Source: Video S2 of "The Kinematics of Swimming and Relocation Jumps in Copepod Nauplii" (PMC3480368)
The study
The authors use high-speed video to describe how nauplii (early larvae) of three marine planktonic copepods move, tracking the body and the tips of the appendages. A nauplius has three pairs of functional appendages: antennules, antennae and mandibles, which carry setae (bristles).

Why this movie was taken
It gives example spontaneous relocation jumps for one of the species, Oithona davisae. Untreated nauplii from culture were filmed at 22°C in small glass cuvettes of seawater containing the dinoflagellate Oxyrrhis marina (about 17 µm) as prey. Transmitted halogen light, no stain or fluorescent marker, one focal plane. The caption lists four examples, numbered 1 to 4, with body lengths 0.133, 0.131, 0.120 and 0.121 mm; they appear to be shown one after another. Recorded at 2000 or 2200 frames per second and played 250 times slower; many frames in the file are repeats, so distinct images are probably about 0.5 ms apart. No clock or scale bar is seen in the frames checked.

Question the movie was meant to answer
How do the body and the appendages of a nauplius move during a relocation jump?

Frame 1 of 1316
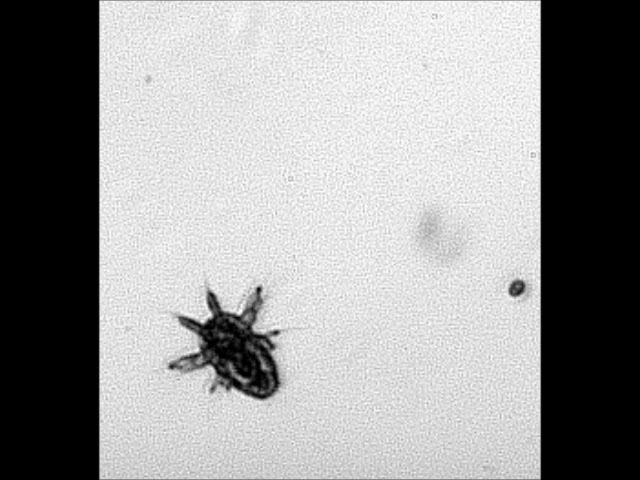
The animal is an *Oithona davisae* nauplius, a larva about 0.13 mm long whose three pairs of jointed limbs are its only propulsion. Head muscles pull on the cuticle to swing the antennules, antennae and mandibles, and the setae extend each limb into a paddle. At this size water viscosity dominates, so the body hardly coasts and a perfectly reversible stroke would gain nothing. Other work on copepod nauplii shows limbs beating backward in sequence, then returning with the limbs and setae folded to lower their drag. *Oithona* nauplii are known as ambush feeders that hang quietly between brief jumps, so a jump carries them to new water. This movie probes how the limb strokes become body displacement.

Here the nauplius appears poised before a power stroke: the antennules point forward from the head, the antennae reach out and forward, and the shorter mandibles project from the flanks, with fine setae trailing off several tips. The sharp limb outlines fit rest or slow motion, though one frame cannot prove stillness. The small oval cell well away from the animal is probably *Oxyrrhis* prey; it lies out of limb reach, and nothing here suggests an attack.

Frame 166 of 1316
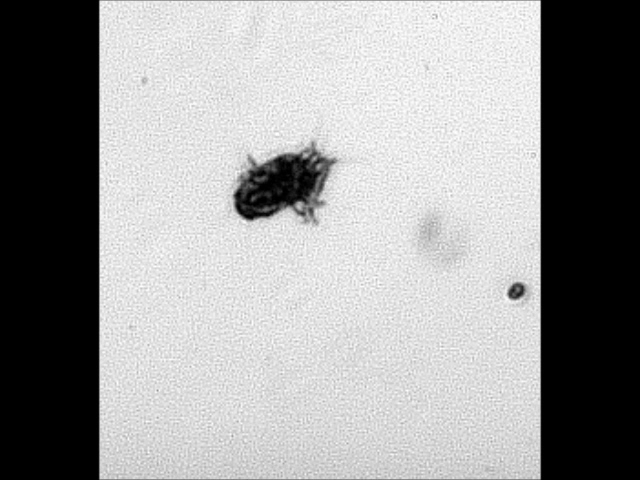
The nauplius launches into a jump with three power strokes, about 7 ms apart, and turns as it goes. In the first, the antennae lead, swinging from the sides back toward the mandibles, and the antennules follow. Before each later stroke the limbs come forward and gather around the head, probably folded for a low-drag return. The mandibles return first and then lead the next sweep, followed by antennae and antennules.

The first stroke carries the body less than half a length, the next two about one length each. The antennae begin the first stroke already out to the sides, which probably shortens their useful arc. After every stroke the body slips backward, by about a quarter length at first and a tenth or more later. At this size the body cannot coast through recovery, so limbs moving forward push it back. Net travel along the path is almost two body lengths.

The heading swings through roughly a right angle, mostly late in each stroke and during recovery. Unequal left and right strokes could cause this, although body roll may contribute. The presumed prey cell remains distant and almost unmoved, which fits relocation rather than attack. The limbs are now gathered forward again, mandibles out, ready for another stroke.

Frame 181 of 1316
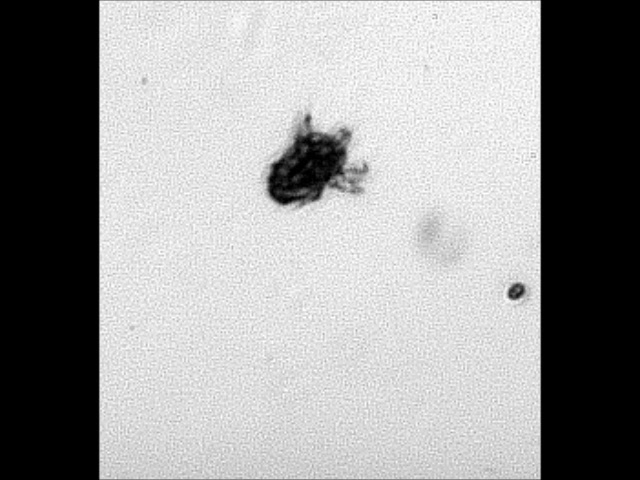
The nauplius goes through another power stroke, and its limbs fire from back to front. The rearmost limb on one flank, probably a mandible, leads: it swings from sticking out sideways to lying back along the body. The small projection on the other flank also disappears, perhaps its partner. The antennae follow, opening from the bunch around the head until they splay on both sides, while what appears to be an antennule still points forward. This supports the staggered order suggested earlier, now within one stroke.

The body advances roughly a third of its length, mostly along its own axis, in steps that grow as the antennae open. That fits thrust building as these larger paddles move broadside to the water, probably with setae spread, although fine setae are blurred here. Delaying the antennules likely reserves thrust for later in the stroke. The heading shifts only slightly, and the body looks shorter and broader, so some roll or pitch is possible.

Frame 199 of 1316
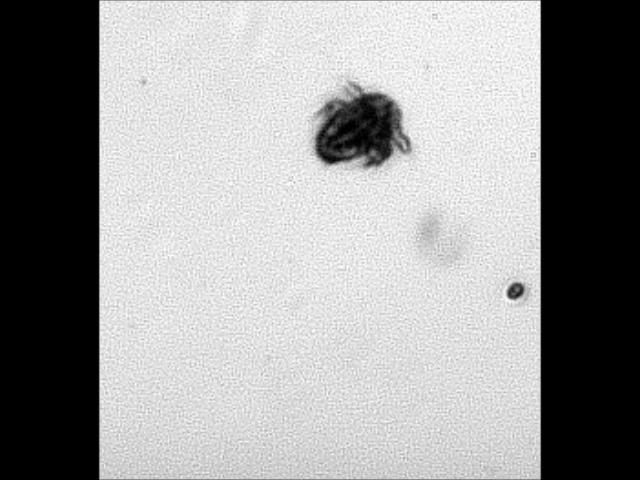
The nauplius finishes its power stroke by handing thrust from the antennae to the antennules. The antennae sweep from splayed sideways to folded back beside the body. Two antennules still point forward as the antennae reach their mid-swing. They then open to either side of the head and swing back, leaving the front bare. This completes the order mandibles, antennae, antennules, and supports the idea that the antennules are held in reserve.

The body advances about two-thirds of its length, mainly along its own axis and with little turning, in roughly 2–3 ms if playback is 250 times slower. It keeps moving while the antennae fold and the antennules take over. Because viscosity would quickly stop a coasting body, continued advance suggests that the staggered strokes overlap in thrust. The near-matched swing on both sides probably keeps the path straight. All visible limbs are now directed backward or held against the flanks, so further travel will require a recovery stroke.

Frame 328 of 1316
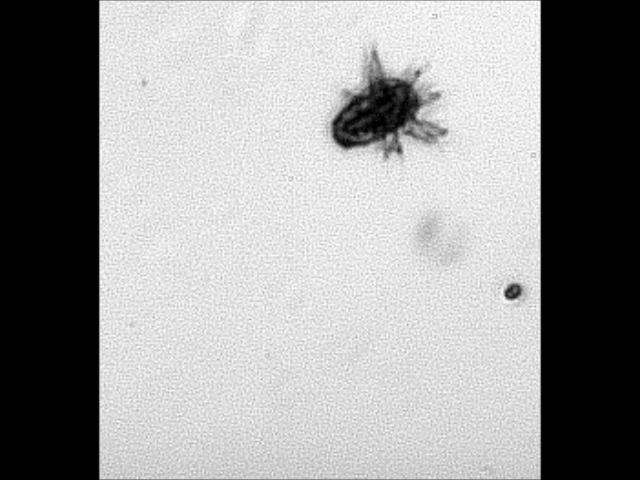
The nauplius resets its limbs and ends this jump. In roughly 3 ms the limbs come forward from along the flanks and gather around the head, and the body slips backward by about a tenth of its length. The slip fits recovery drag pulling the animal backward, and its smallness fits limbs and setae folded on the return.

The antennules then separate in front of the head, the antennae spread outward, and the small mandibles project from the flanks again, restoring nearly the pose seen at the start. As they open, the body creeps forward by about a quarter length at a falling rate over roughly 10 ms, more than recovering the slip. Coasting should die out within a few milliseconds at this size, so the slow spreading probably adds a little thrust, perhaps through muscle relaxation or cuticle recoil. The nauplius then holds nearly still, primed to sense prey or jump again, with the distant presumed prey ignored.

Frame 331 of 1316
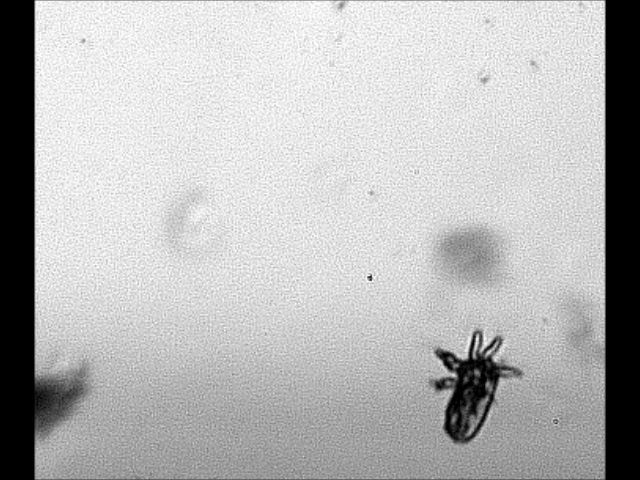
The recording cuts to a second nauplius, presumably the caption's example 2 (0.131 mm), so the new position and heading are not movement by the first animal. This larva also seems poised before a jump: two antennules point forward from the head, an antenna reaches out on each side, and a shorter limb, probably a mandible, projects from one flank. The recurrence of this pose in another individual suggests it is the usual ready posture. The antennules have their whole backward arc available, but the antennae stand almost at right angles to the body. A stroke begun from here would use only part of the antennal arc, less than one begun with the limbs gathered ahead of the head, as in the first larva's later strokes.

The partner mandible is not evident, probably because the body is rolled slightly and hides it or puts it out of focus. Crisp limb outlines fit rest, but one pose cannot exclude slow drifting. No sharply focused cell of *Oxyrrhis* size lies within limb reach. The blurred object ahead is outside the focal plane, so its identity and distance are uncertain.

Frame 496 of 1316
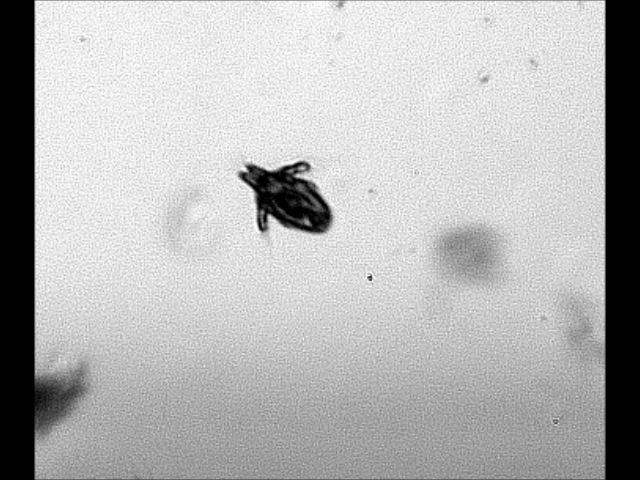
The second nauplius turns first, then drives away through repeated strokes. Its first stroke is one-sided: the right antenna and right antennule sweep back while the left antennule, antenna and mandible stay extended. The heading swings about 40° to the left, and the body gains only a fifth of a length, half of which it loses as the limbs return. This is direct evidence that unequal left and right strokes steer the animal. *Oithona davisae* nauplii also open about half of their prey attacks with an asymmetrical turning stroke (PMC3483301), so the same manoeuvre seems to serve both kinds of jump.

Two full strokes follow, roughly 6 ms apart, and a fourth is under way. In each, the mandibles go back first, then the antennae, while the antennules stay together ahead of the head until last. Each full stroke carries the body a little over one length, and it then slips back about a tenth as the limbs come forward, so recovery costs some distance each time. In all the larva covers nearly three body lengths. The turn continues more gradually, reaching about 70° overall. The current pose, with antennae partway back, leaves the antennules available to extend thrust; no prey capture is visible.

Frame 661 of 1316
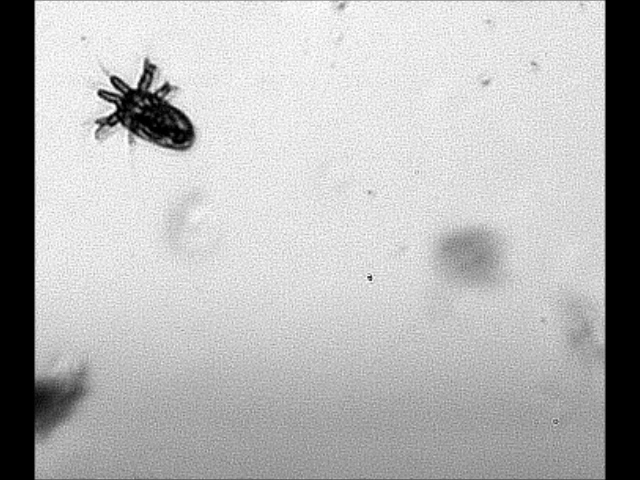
The second nauplius finishes its fourth stroke, makes one more, then resets its limbs and stops. After the current stroke it gathers its limbs near the head, mandibles standing out from the flanks. In the fifth stroke the mandibles fold first, the antennae then sweep back along the body, and the antennules splay last to either side of the head. This repeats the first animal's antenna-to-antennule handover and carries the body about 1.3 lengths.

After both strokes the body slips back by rather more than a tenth of its length while the limbs come forward. The limbs then spread slowly into the ready pose as the body creeps ahead about 0.3 length, slowing almost to zero over several milliseconds. The same slip and creep ended the first larva's jump, so both seem to be regular parts of the cycle. The heading stays nearly constant over roughly 1.8 lengths, so turning came mainly early in this jump, probably because the later strokes were more balanced.

The nauplius then holds its limbs spread for about 6 ms. The right mandible, not evident before the jump, now stands out sharply, while the left one has become faint. The animal has therefore probably rolled a little, which supports the missing limb having been hidden or out of focus.

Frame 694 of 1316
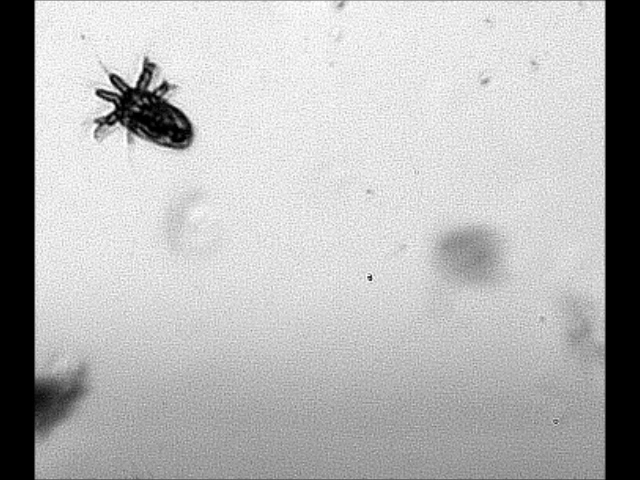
The second nauplius stays at rest in its ready pose: the antennules, antennae and visible mandibles keep nearly the same spread, with no new stroke. Its body shifts by only about 2% of its length over an estimated 4–5 ms, and small suspended particles shift about as far in the same direction. The larva is therefore probably being carried with the water (or the whole view moved slightly) rather than swimming.

This supports viscosity having already stopped the jump, with no measurable coasting left. Holding the limbs forward and apart probably combines readiness for another power stroke with exposure of the setae, which in other copepods include sensors of water movement. These few milliseconds are too short to show sinking, or whether the pose is held by steady muscle tension or by passive stiffness of the limb joints.

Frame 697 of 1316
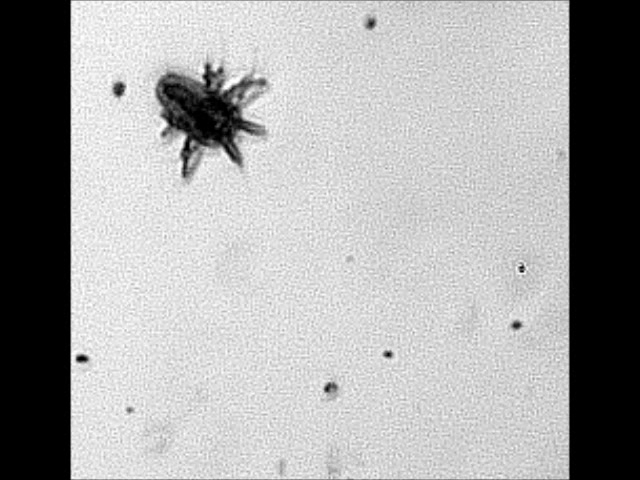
The recording cuts to a third nauplius, presumably the caption's example 3 (0.120 mm), so the reversed heading is not a turn by the second larva. This animal also appears poised before a jump, and all three limb pairs can be made out at once. Two simple, unbranched antennules point ahead of the head, a forked antenna reaches out on each side, and the shorter mandibles stand out farther back. Antennae and mandibles are two-branched in copepod nauplii generally; the branches and their setae probably widen these paddles during the power stroke.

Finding the same forward-and-spread posture in a third individual strengthens the case for a standard ready pose, although one pose cannot prove rest. Several suspended bodies are about *Oxyrrhis* size relative to the larva. The nearest lies roughly half a body length behind the tail end, beyond limb reach, and nothing yet suggests the larva is responding to it.

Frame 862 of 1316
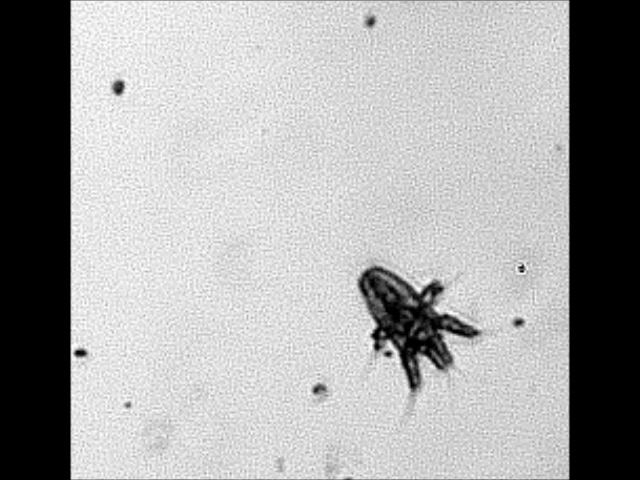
The third nauplius makes its jump with little turning, carrying itself about 2.8 body lengths in three strokes roughly 6.5 ms apart. In the first, the antennae lead, swinging back from the sides until they meet the mandibles, while the antennules still point forward and follow last. That stroke gains about half a length, then the body slips back as the limbs gather ahead of the head, leaving a net quarter or so. The next two strokes start from the gathered pose and carry the body about 1.2 and 1.5 lengths. In these the mandibles go first, then the antennae, then the antennules. A longer antennal sweep probably explains the greater gain.

The heading turns only about 10°. The paired limbs sweep back nearly in step, supporting the idea that balanced strokes keep the path fairly straight.

Each time the limbs come forward again the body moves back by between a sixth and a fifth of its length. Each slip coincides with the returning limbs, so recovery drag is the likely cause, though pitch could contribute.

As the larva passes, it pushes a suspended cell about a body length to its side away by roughly a tenth of a length, so its stroke also moves the surrounding water. A small body beside one mandible has not moved even though limbs swept past it, so it probably lies at another depth; no capture is evident.

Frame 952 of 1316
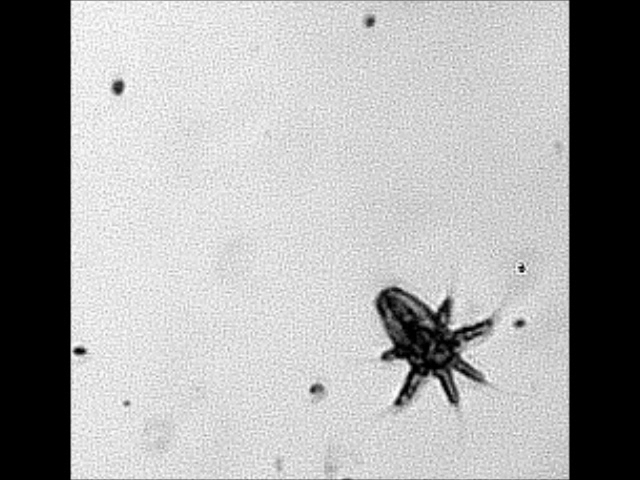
The third nauplius ends its jump by opening its limbs from the tight bunch into the ready pose, then rests. The antennules separate ahead of the head, the antennae swing outward and somewhat backward, and the mandibles come to stand out from the flanks. As they open, the body creeps forward about a quarter of its length, mostly in the first 4 ms or so, and stops as the limbs settle. The first larva gained about the same distance in this phase. Because coasting should die out quickly at this size, the matching timing supports weak thrust from the opening limbs. The cell pushed aside earlier, about a body length away, now moves only about a tenth as far as the larva, so any leftover water motion there is slight; flow closer to the body remains possible.

For roughly the last 6 ms the larva holds the spread pose with no new stroke and almost no travel. The small body beside one mandible has stayed in place and now overlaps that limb, while another lies just beyond an antenna. *Oithona davisae* nauplii draw prey in with further limb beats and then handle it for hundreds of milliseconds with the limbs still beating (PMC3483301). Neither is seen here, so this still fits relocation rather than feeding.

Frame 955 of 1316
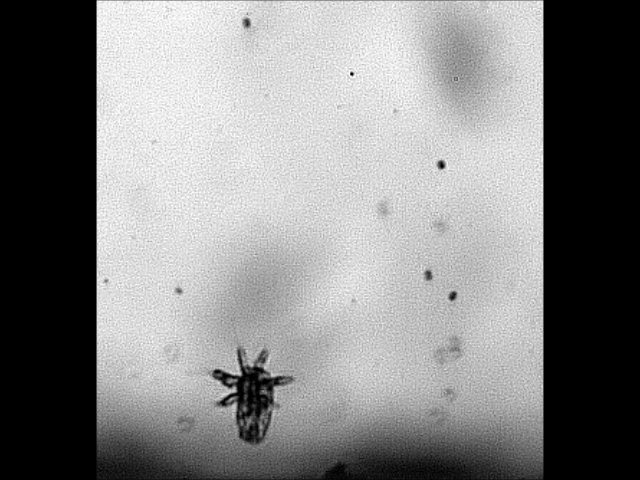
The recording cuts to a fourth nauplius, presumably the caption's example 4 (0.121 mm), so the new position and heading are not movement by the third. This larva also seems poised to jump: two antennules point ahead of the head, an antenna reaches out on each side, and one mandible projects from a flank, with only a faint trace of its partner opposite. The uneven mandibles probably reflect a slight roll of the body or the shallow focus rather than a one-sided stroke.

With four of four individuals first seen in this forward-and-spread posture, it is very likely the standard resting pose in *Oithona davisae*. It leaves the antennules a long backward arc, but the antennae already stand out sideways, so the first stroke will probably be short, as in the other larvae. The pose may favour spreading the setae to sense prey over maximum thrust. One pose still cannot prove rest.

Several sharp bodies of about *Oxyrrhis* size lie beyond limb reach. The dark, blurred zone behind the tail may be a surface or debris; if it lies close by, it could add viscous drag at launch.

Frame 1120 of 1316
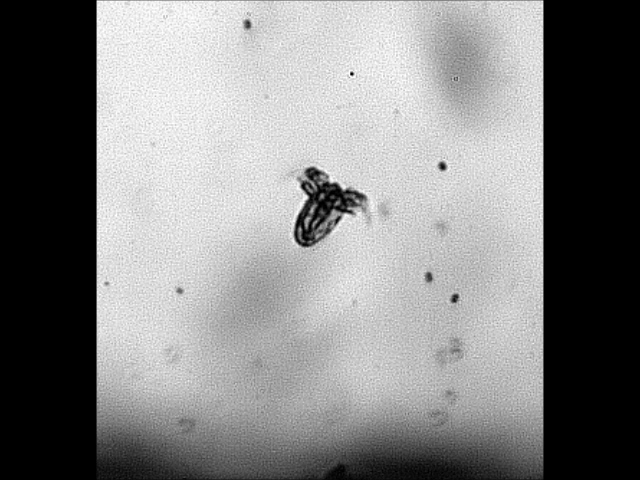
The fourth nauplius holds its ready pose for about 4 ms, which confirms that it was at rest, then jumps about 2.7 body lengths through three strokes roughly 6.5 ms apart. In the first, the antennae swing back from the sides until they lie beside the mandibles, and the antennules sweep after them. This is the same antenna-before-antennule order seen in the other larvae. The stroke carries the body a little over half a length, like the first stroke of the third larva, so the dark zone behind it caused no obvious drag at launch. The body then slips back about a fifth of a length as the limbs gather ahead of the head.

The second and third strokes start from this gathered pose and each carry the body about 1.3 lengths, with a smaller slip between. The mandibles fold back first, the antennae sweep through a wide arc while the antennules stay together in front, and the antennules finish. Most of a roughly 30° rightward turn comes with the second stroke and its recovery. Stronger thrust on the left could cause this, although body roll may contribute.

The limbs are now coming forward beside the head with setae trailing, probably a low-drag recovery, and the body is slipping back again. The suspended cells shift only slightly and together, with no sign of capture.

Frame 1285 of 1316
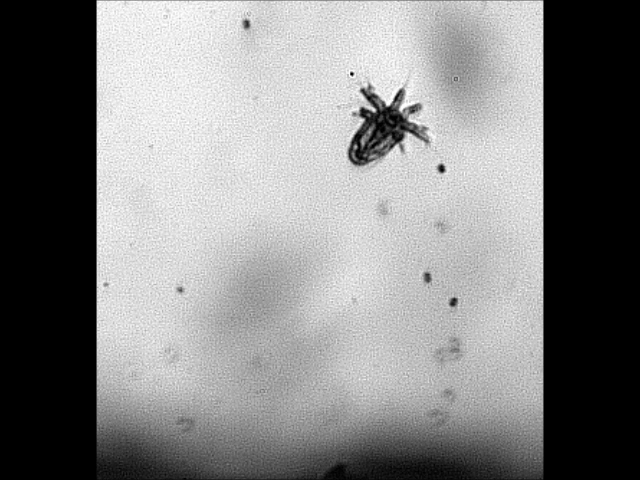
The fourth nauplius makes one last power stroke, then resets its limbs and stops. After the recovering limbs have gathered at the head, its mandibles fold back, its antennae follow against the flanks, and both antennules sweep out sideways last, leaving the front of the head bare. All four larvae have now shown the antenna-before-antennule handover. The stroke carries the body about 1.2 lengths. As the limbs come forward again the body slips back by about a sixth of a length, so this larva too loses ground after each stroke.

The limbs then open into the ready pose while the body creeps forward by about a quarter to a third of its length over several milliseconds, with only a slight change of heading. This matches the creep in the other three larvae, which supports weak thrust from the opening limbs, although residual water motion close to the body remains possible.

For the last 8 ms or so the larva barely moves. One antenna now points toward a presumed *Oxyrrhis* cell about a third of a body length beyond its tip. That is within the distance at which these nauplii can detect swimming prey, about 0.09 mm on average from the antennule tip (PMC3483301). No new beating follows, so the jump still fits relocation.

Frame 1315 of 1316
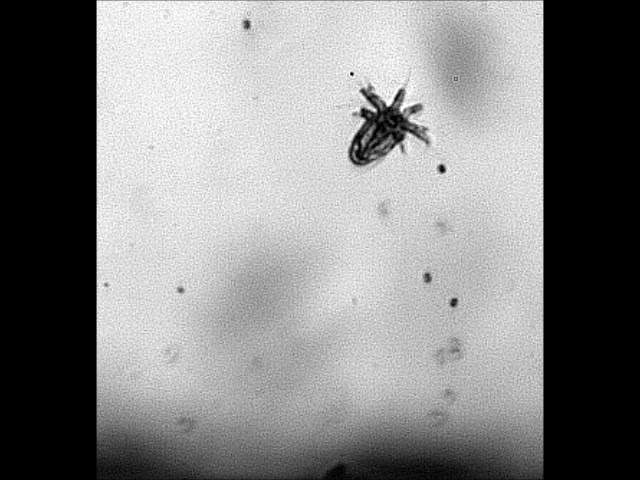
The fourth nauplius stays at rest in its ready pose, with no new stroke: antennules, antennae and mandibles keep the same angles, and the body does not advance measurably over an estimated 4 ms. Since the jump's larger displacements took only a few milliseconds each, this stillness shows that travel ends once the limbs stop working, as expected where viscosity leaves almost no coasting. The four examples together fit a start-and-stop cycle in which repeated strokes carry the body and the limbs then return forward and spread, ready for the next jump.

The presumed *Oxyrrhis* cell beyond one antenna's tip also stays put and draws no response. That does not show whether it is inactive or undetected: even a swimming cell would probably cover only a micrometre or two in this time. Slow sinking of the larva would likewise be too small to see.

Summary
An *Oithona davisae* nauplius relocates by beating three limb pairs backward in sequence about 145–160 times per second. It steps forward with each power stroke and slips backward during each recovery, so it gains ground only because the return costs less than the stroke earns.

Four larvae each start with limbs spread forward and return to nearly that pose. Times assume 30 frames per second in the file and 250-fold slowing; distances are approximate because pitch changes the apparent body length.
- Larva 1 (frames 1–328, about 44 ms): four strokes, about three body lengths along its path, turning a little over a right angle.
- Larva 2 (frames 331–694, about 48 ms): five strokes, about four and a half lengths, turning about 70–75°, mainly early.
- Larva 3 (frames 697–952, about 34 ms): three strokes, about three lengths, fairly straight.
- Larva 4 (frames 955–1315, about 48 ms): four strokes, nearly four lengths, with a modest rightward turn.

All then held almost still for several milliseconds. No prey capture was visible, so the jumps fit relocation.

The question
The movie answers the question well for limb order and body motion in the filmed plane. From rest, the antennae strike first and the antennules follow (frames 19–46, 712–739, 985–1015). The mandibles return early and lead the next stroke, so later strokes run mandibles, antennae, antennules (for example 166–199, 526–556, 1081–1114). This is the same repeating order reported for this species' prey attacks, at about 160 Hz (PMC3483301). The body slips back by about 0.1–0.3 length after all 16 strokes, as the limbs come forward.

Steering is clearest in larva 2, whose first stroke used only the right antenna and antennule and swung the heading about 40° to the left (349–376). Other turns may also come from unequal strokes, but roll was not excluded. Setal spreading, motion out of the plane and forces remain unclear.

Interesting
1. The first stroke carries the body only about half as far, or less. It gains 0.2–0.6 length, later strokes about 1.0–1.5. In the ready pose the antennae already stand about 60–90° from the forward axis, whereas later strokes start with them gathered ahead of the head, so a shorter arc probably explains the difference. Larva 2's one-sided stroke adds a further loss. Confidence is high for the pattern, moderate for the cause. A hydrodynamic model driven by tracked limb angles could test it. The ready pose may trade thrust for exposing the setae.

2. Recovery drives the body backward. Peak speeds of roughly 50 mm/s imply a Reynolds number of only a few, too low for the body to coast through recovery. Confidence in the slip is high. Two-camera tracking would separate it from pitch, and imaging the setae would show how folding limits it.

3. Larvae creep forward while reopening their limbs. All four gain about a quarter to a third of a length over several milliseconds. Opening limbs may add weak thrust, or residual flow near the body may carry it. A cell about one body length beside larva 3 moved only about a tenth as far as the larva, which argues against strong flow at that distance. Confidence in the movement is high, in the cause low to moderate. Particle tracking close to the limbs could decide.

